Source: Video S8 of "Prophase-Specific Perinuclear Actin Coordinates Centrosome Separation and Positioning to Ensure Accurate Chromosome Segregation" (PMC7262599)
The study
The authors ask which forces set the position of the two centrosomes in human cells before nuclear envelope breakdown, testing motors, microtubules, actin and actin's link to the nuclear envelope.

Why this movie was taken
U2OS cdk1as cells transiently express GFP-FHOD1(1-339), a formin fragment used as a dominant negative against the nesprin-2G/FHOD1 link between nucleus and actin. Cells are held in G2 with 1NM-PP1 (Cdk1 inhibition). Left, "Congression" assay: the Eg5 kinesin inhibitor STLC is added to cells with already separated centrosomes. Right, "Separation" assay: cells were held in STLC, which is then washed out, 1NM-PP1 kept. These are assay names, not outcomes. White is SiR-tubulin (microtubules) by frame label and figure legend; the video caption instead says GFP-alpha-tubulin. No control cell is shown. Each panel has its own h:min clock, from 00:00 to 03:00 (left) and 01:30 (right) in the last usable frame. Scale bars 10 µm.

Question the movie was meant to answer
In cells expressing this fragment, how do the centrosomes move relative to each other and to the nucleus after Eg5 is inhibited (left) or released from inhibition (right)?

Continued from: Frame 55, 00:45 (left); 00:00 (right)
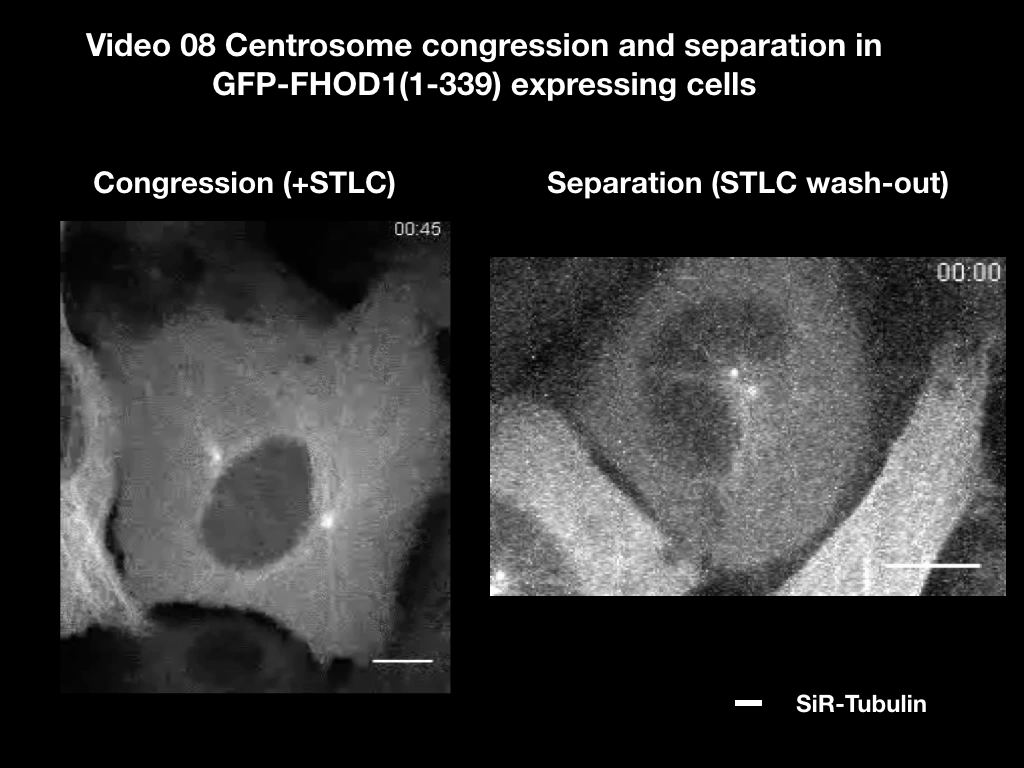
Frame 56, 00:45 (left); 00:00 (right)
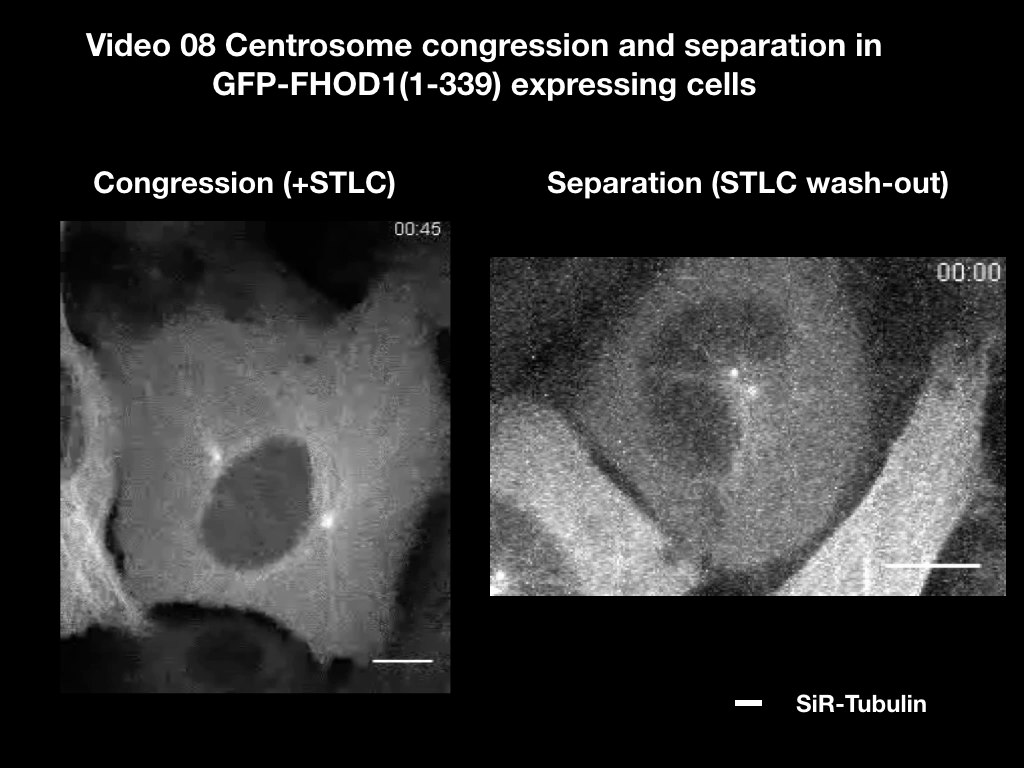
Neither cell has changed, because the clocks still read 00:45 and 00:00. The unchanged centrosome spacing is no further evidence about Eg5 inhibition or release.

The held time point does show that the congression cell is still before nuclear envelope breakdown: its nucleus excludes tubulin sharply, and no spindle has formed. The Cdk1 block is therefore holding, and the lack of congression so far cannot be put down to mitotic entry.

Both asters now stand slightly off the envelope, with their centres roughly 2 to 3 µm from the nuclear rim, including the upper one that touched it earlier. This weakens the earlier reading of a tight tether there, although microtubules could still connect an aster to motors on the envelope across that gap. The lower aster's tract along the flattened flank is consistent with such a connection, but a single plane cannot show whether it carries force.

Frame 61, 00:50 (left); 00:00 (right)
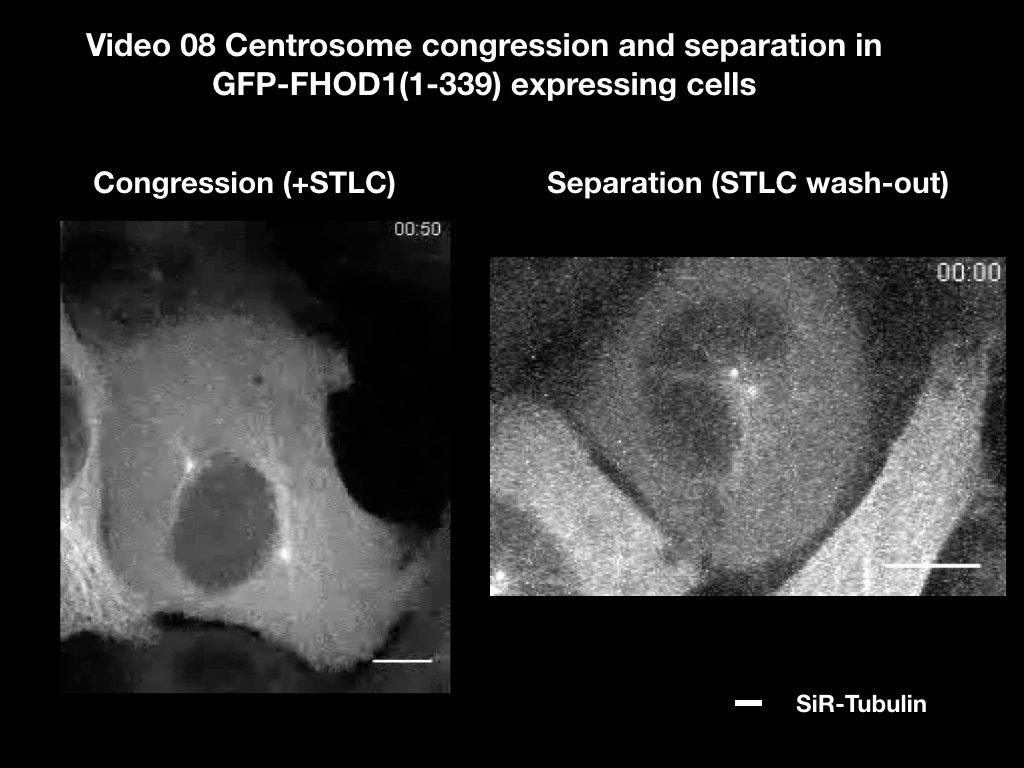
The congression cell abruptly retracts one side: the margin beside and above the lower aster pulls in by about 20 µm or more within five minutes, leaving a smooth concave edge between protruding corners. Adhesions there probably released under actomyosin tension, though neither is labelled. The cell contents shift with it, with the nucleus moving about 7 µm, the upper aster 5 µm and the lower aster 9 µm away from the retracting side.

The centrosomes nonetheless stay about 22.5 µm apart and roughly 145° apart around the nucleus, so this is bulk displacement without congression. Nuclear movement alone therefore does not show that its nesprin-2G/actin link is intact, because flowing cytoplasm could carry it.

Both asters now sit nearer the rim, each with a microtubule tract along its flank, consistent with continued nuclear association. The nucleus stands more upright while the aster axis tilts the opposite way, so the short-axis alignment noted at 00:45 was transient.

The separation cell's clock remains at 00:00.

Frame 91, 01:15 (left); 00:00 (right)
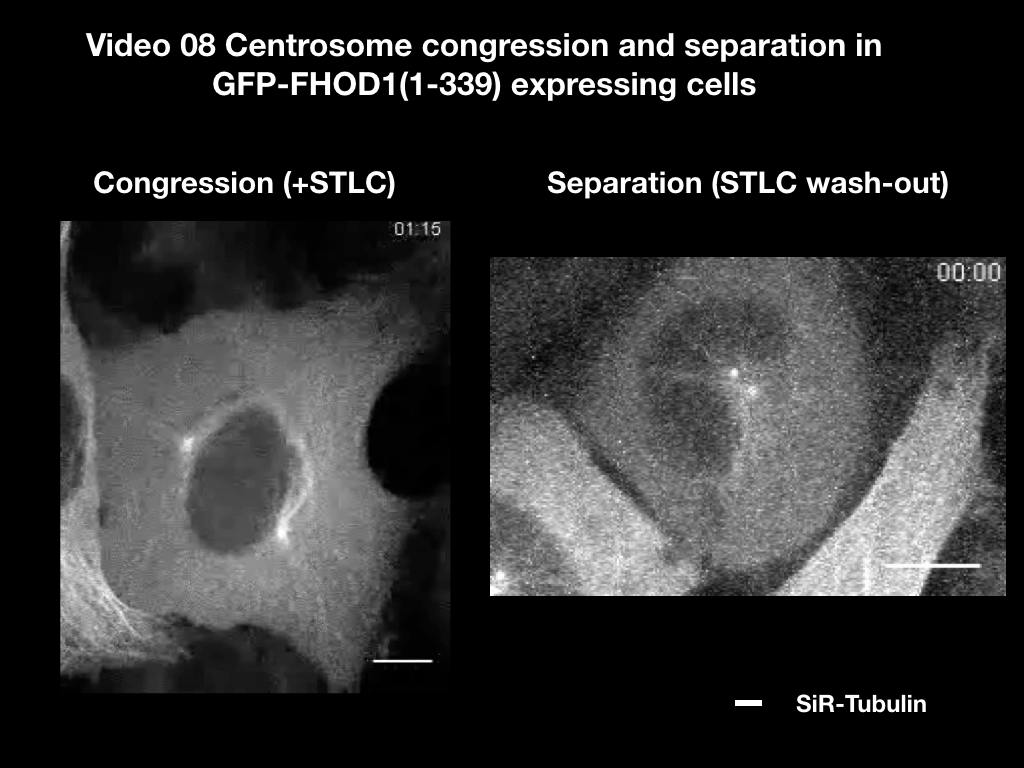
The congression cell still keeps its centrosomes about 22 to 23 µm apart at 01:15, with no net approach, while its nucleus moves between them. The nucleus travels about 7 to 8 µm away from the lower cell edge, fastest in the last five minutes, and both asters follow only about 4 µm. The asters are now about 170° apart around the nucleus, nearly opposite, and the shorter way has just switched to the lower side. The earlier suggestion that the upper side was the likelier path therefore no longer holds. This movement argues against a rigid tether to the envelope, but would suit a sliding one.

The lower aster has built up thick microtubule bundles that bow along the nuclear flank, while the upper aster's tract arches over the nuclear top, with no clear continuous bridge. These bundles could push on or pull along the envelope, although focus may affect their brightness. Meanwhile the cell spreads again on its retracted side, so cytoplasmic flow could also carry the nucleus.

The separation cell's clock remains at 00:00.

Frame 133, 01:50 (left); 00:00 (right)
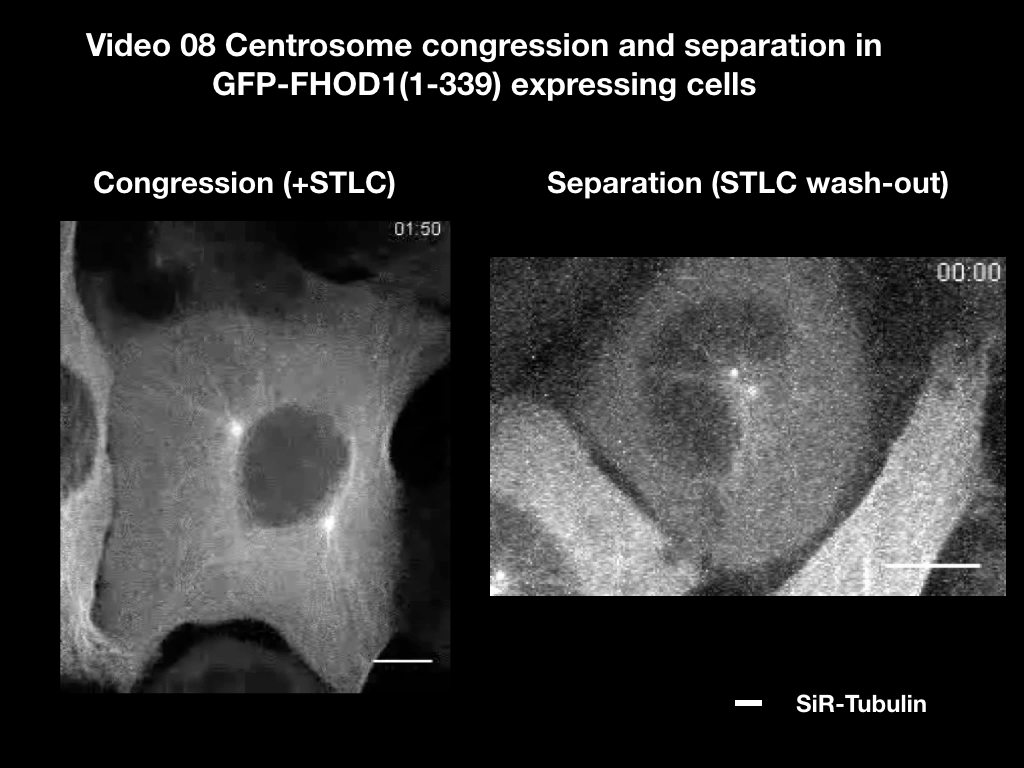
The congression cell moves its nucleus and both centrosomes together without bringing the centrosomes closer. Nucleus and asters all travel about 8 to 10 µm toward the respreading side, roughly half of it in the first ten minutes, while spacing stays near 22 to 24 µm and the angle around the nucleus near 155°. That margin advances less than the nucleus does, so the cell is not simply drifting as a whole. Microtubule pulling through the asters, carriage by cytoplasmic flow or both could drive this. The shared movement revives the case for nucleus–aster coupling that the slip at 01:15 had weakened.

Meanwhile the lower aster's thick bundles along the nuclear flank become thinner, and both asters come to show more radial microtubules, especially from the lower one toward the nearby cell corner. Such arrays could help hold the asters apart by pulling at the cortex, though focus may contribute. The nucleus becomes rounder, with its envelope apparently intact. The separation cell's clock remains at 00:00.

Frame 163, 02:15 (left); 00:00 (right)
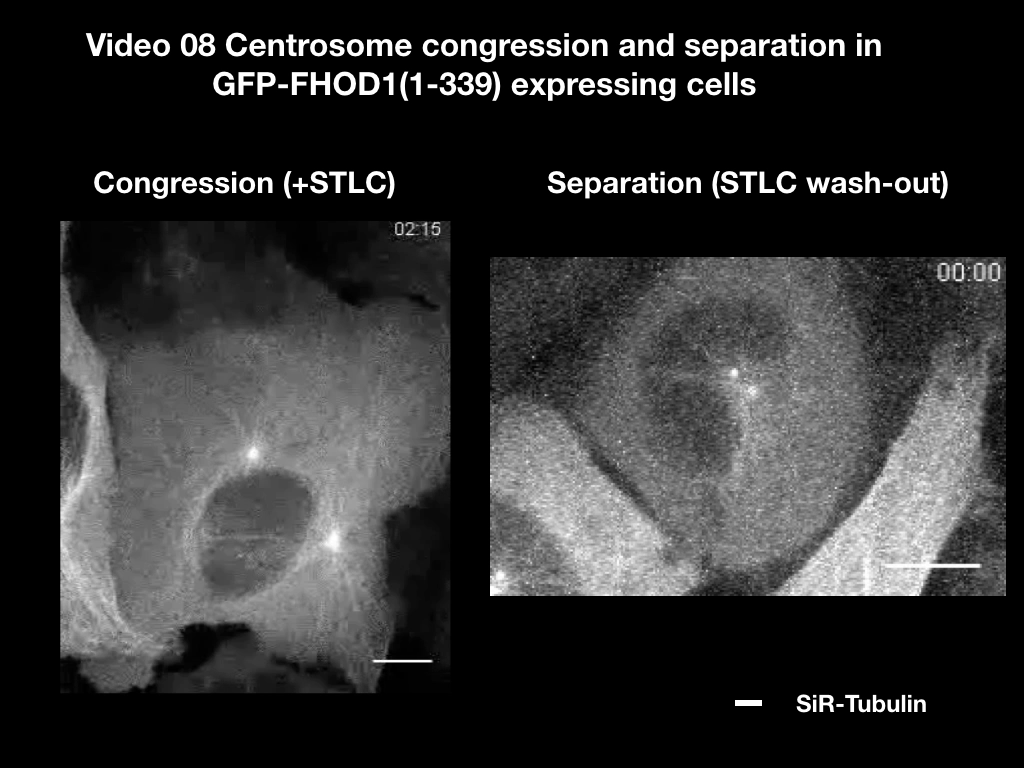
The congression cell's nucleus slides out from between its centrosomes, leaving them only slightly closer, at about 21 µm instead of 23. It travels about 13 µm down and away from the respreading side, fastest around 02:05 to 02:10, while the asters move only 3 to 5 µm. Their angle around the nucleus falls from about 155° to 95°, mostly by nuclear slip, and the short route is again on the upper side. Both asters now stand off the envelope, so the shared movement up to 01:50 did not reflect a rigid tether.

At 02:05 a thick bundle from the lower aster skirts the nuclear underside. As the nucleus moves past, a tubulin line appears across a two-lobed nucleus, probably that bundle in a surface furrow. The nucleus may be squeezing past it, pulled or carried by flow. Motors are another possibility: in other G2 U2OS cells, kinesin-1 drives nucleus and centrosomes apart when dynein is lost [PMC2850381]. No motor is labelled here.

The small approach, confined to the last ten minutes, could begin congression but needs confirming. The separation clock remains at 00:00.

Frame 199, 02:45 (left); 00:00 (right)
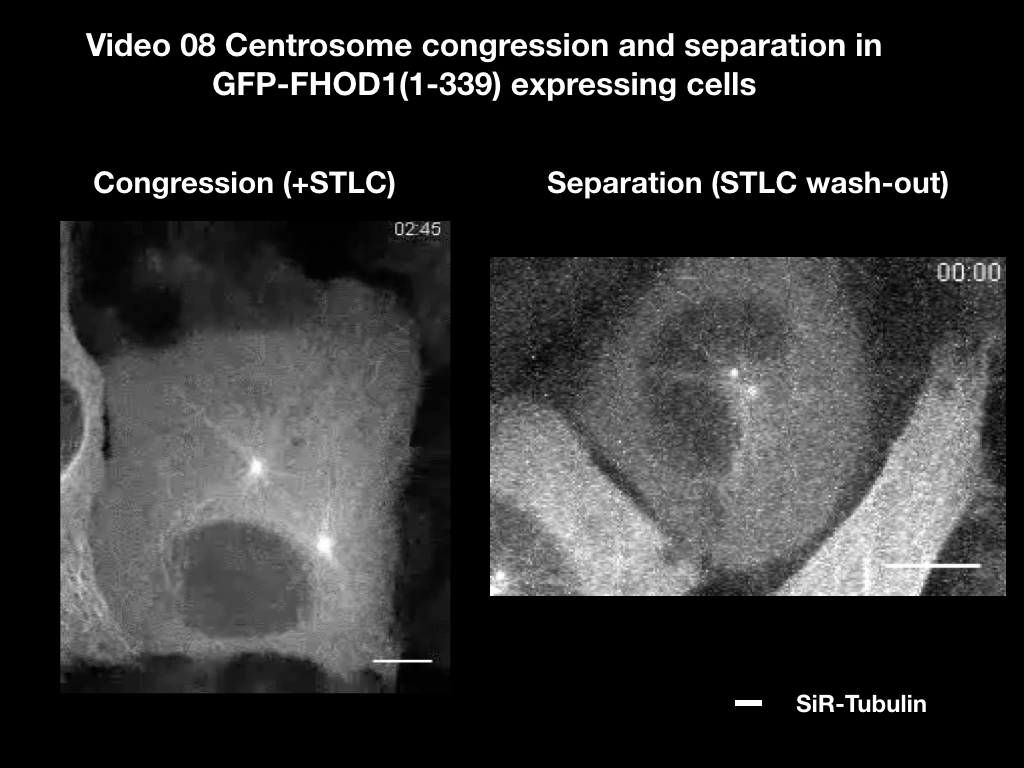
The congression cell's centrosomes are now slowly drawing together, which supports the tentative approach seen at 02:15. Their spacing falls steadily from about 21 to 18 µm. The upper aster does most of this, moving about 2 µm toward the lower one.

The nucleus slips about 8 µm further toward the spreading lower cell edge, mostly from 02:20 to 02:35. The angle between asters falls from about 95° to 60°, and the direct line between them no longer crosses the nucleus. Its departure could ease the approach, but this is a coincidence in time: inward pull on the microtubules or cytoplasmic flow could move asters and nucleus independently.

Around 02:30 to 02:35, tubulin tracts run from the upper aster down both nuclear shoulders, one toward the lower aster, while the nuclear top tapers toward it. The nucleus then broadens as the gap to that aster widens to about 9 µm, suggesting a strained, yielding connection. The furrow line disappears by about 02:35, consistent with the bundle slipping off the nucleus, or with a focus change.

The separation clock remains at 00:00.

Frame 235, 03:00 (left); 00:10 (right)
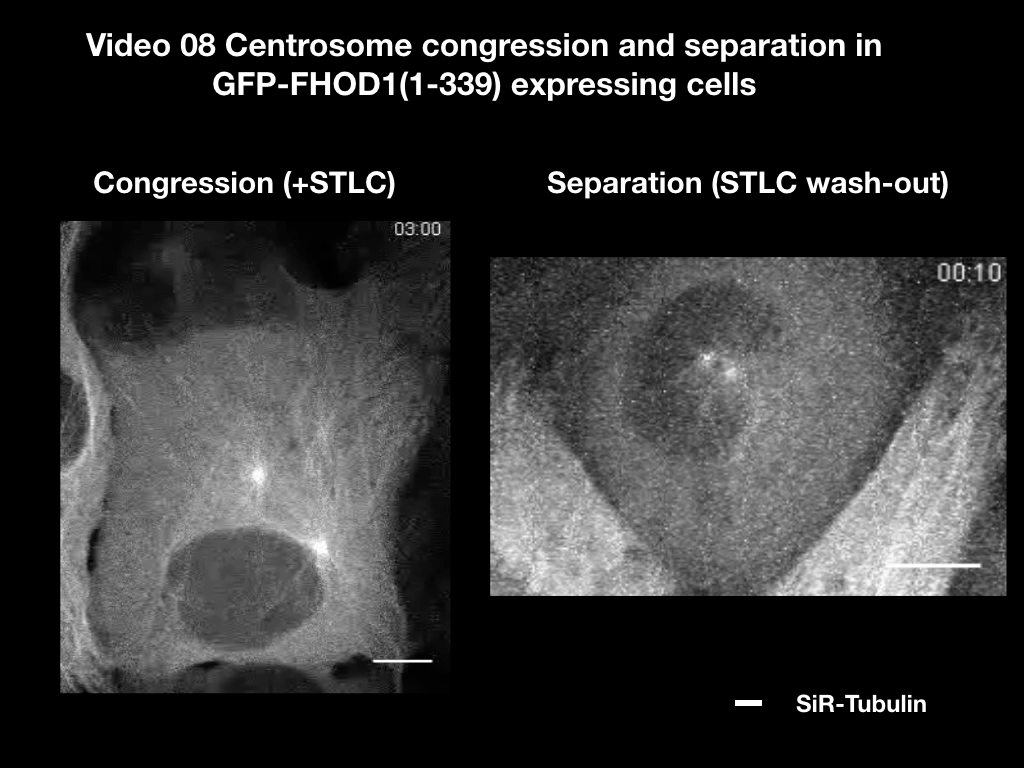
The congression cell ends with its centrosomes still slowly approaching: spacing falls from about 18 to 17 µm, mainly because the upper aster moves nearly 2 µm toward the nucleus and its partner. The nucleus no longer slips away, and its broader profile now reaches the lower aster, by flattening or a change of focus. Three hours after Eg5 inhibition, congression is real but partial: about 4 µm was lost in the first ten minutes, perhaps with a change of plane, and the rest went after 02:05 as the nucleus moved off. In a control cell of the same study, centrosomes about 12 µm apart within the nuclear outline met near its centre in about an hour. The contrast fits weaker inward force with the fragment, but the starting spacing differs and these are single cells.

The separation cell now advances to 00:10. Its centrosomes stay paired, about 3 µm apart against 2.8 µm at the start, so Eg5 has not visibly driven separation; STLC may still be leaving. The pair shifts about 3 µm as a unit, further than the nucleus, and now overlies its edge, probably deeper in the recess. The line across the nucleus fades, and at 00:05 curved microtubules run from the pair along the lower lobe, though focus may contribute.

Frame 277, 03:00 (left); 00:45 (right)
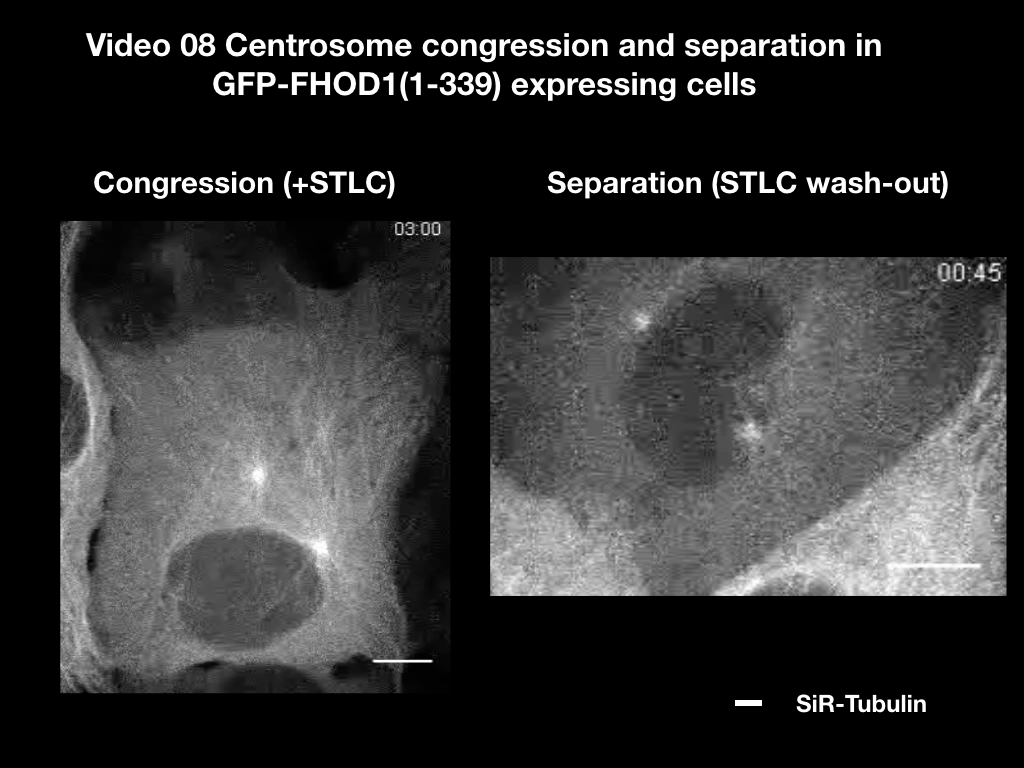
The separation cell now parts its centrosomes strongly, from about 3 µm apart at 00:10 to 14 µm at 00:30. Spacing then barely changes until 00:35, before reaching about 16.5 µm at 00:45. The rate peaks near 0.7 to 0.8 µm/min between 00:15 and 00:25, probably because released Eg5 slides antiparallel microtubules apart once STLC has left. Dynein or cortical pulling could add force, especially as the asters move beyond easy overlap.

The upper centrosome leads, crossing the tubulin-poor nuclear face to the opposite rim by 00:25; the lower then moves along the indented flank. The pair's overlap with the nucleus at 00:10 was therefore probably the start of this crossing, over or under the envelope, perhaps along the suspected groove. They end on nearly opposite sides, across the nucleus's short axis, with tubulin still excluded from it. Separation can therefore proceed with the fragment present, though without a control its speed cannot be called normal.

The congression cell remains held at 03:00.

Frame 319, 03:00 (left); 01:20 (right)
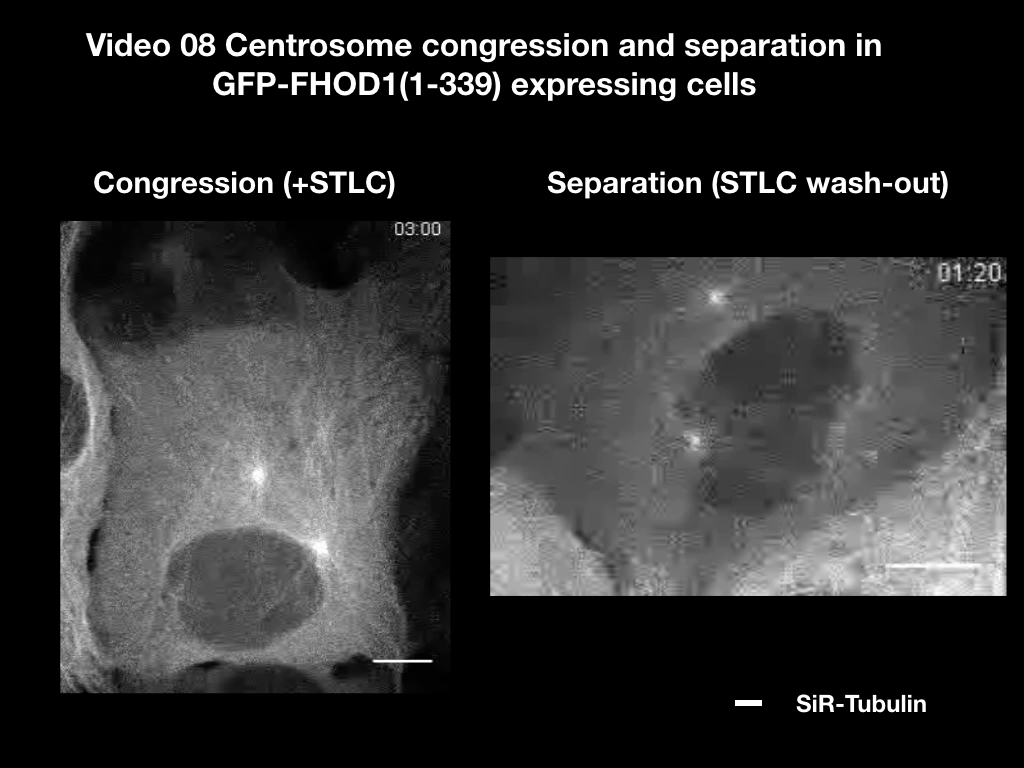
The separation cell loses the arrangement it had just reached: with Eg5 released, its centrosomes do not stay on opposite sides of the nucleus. Until about 01:05, nucleus and asters move the same way as neighbouring margins shift, probably partly as whole-cell movement, while spacing eases from about 16.5 to 14 µm. The lower aster then crosses the nuclear face, lying between two tubulin-poor lobes at 01:10, and by 01:20 reaches the same flank as its partner. Spacing dips to about 11 µm, then recovers to 16 µm as the upper aster moves off the rim.

The angle around the nucleus falls from about 180° to 80°, so the short-axis position at 00:45 was transient. A paler band joins the lobes along this path, supporting the suspected groove, through which dynein or cortical pulling could draw the aster. Because an aster above or below the nucleus hides part of the spacing in depth, the dip may not be true congression. Eg5 could restore the spacing, but does not by itself fix the asters to the nucleus. The congression cell is still held at 03:00.

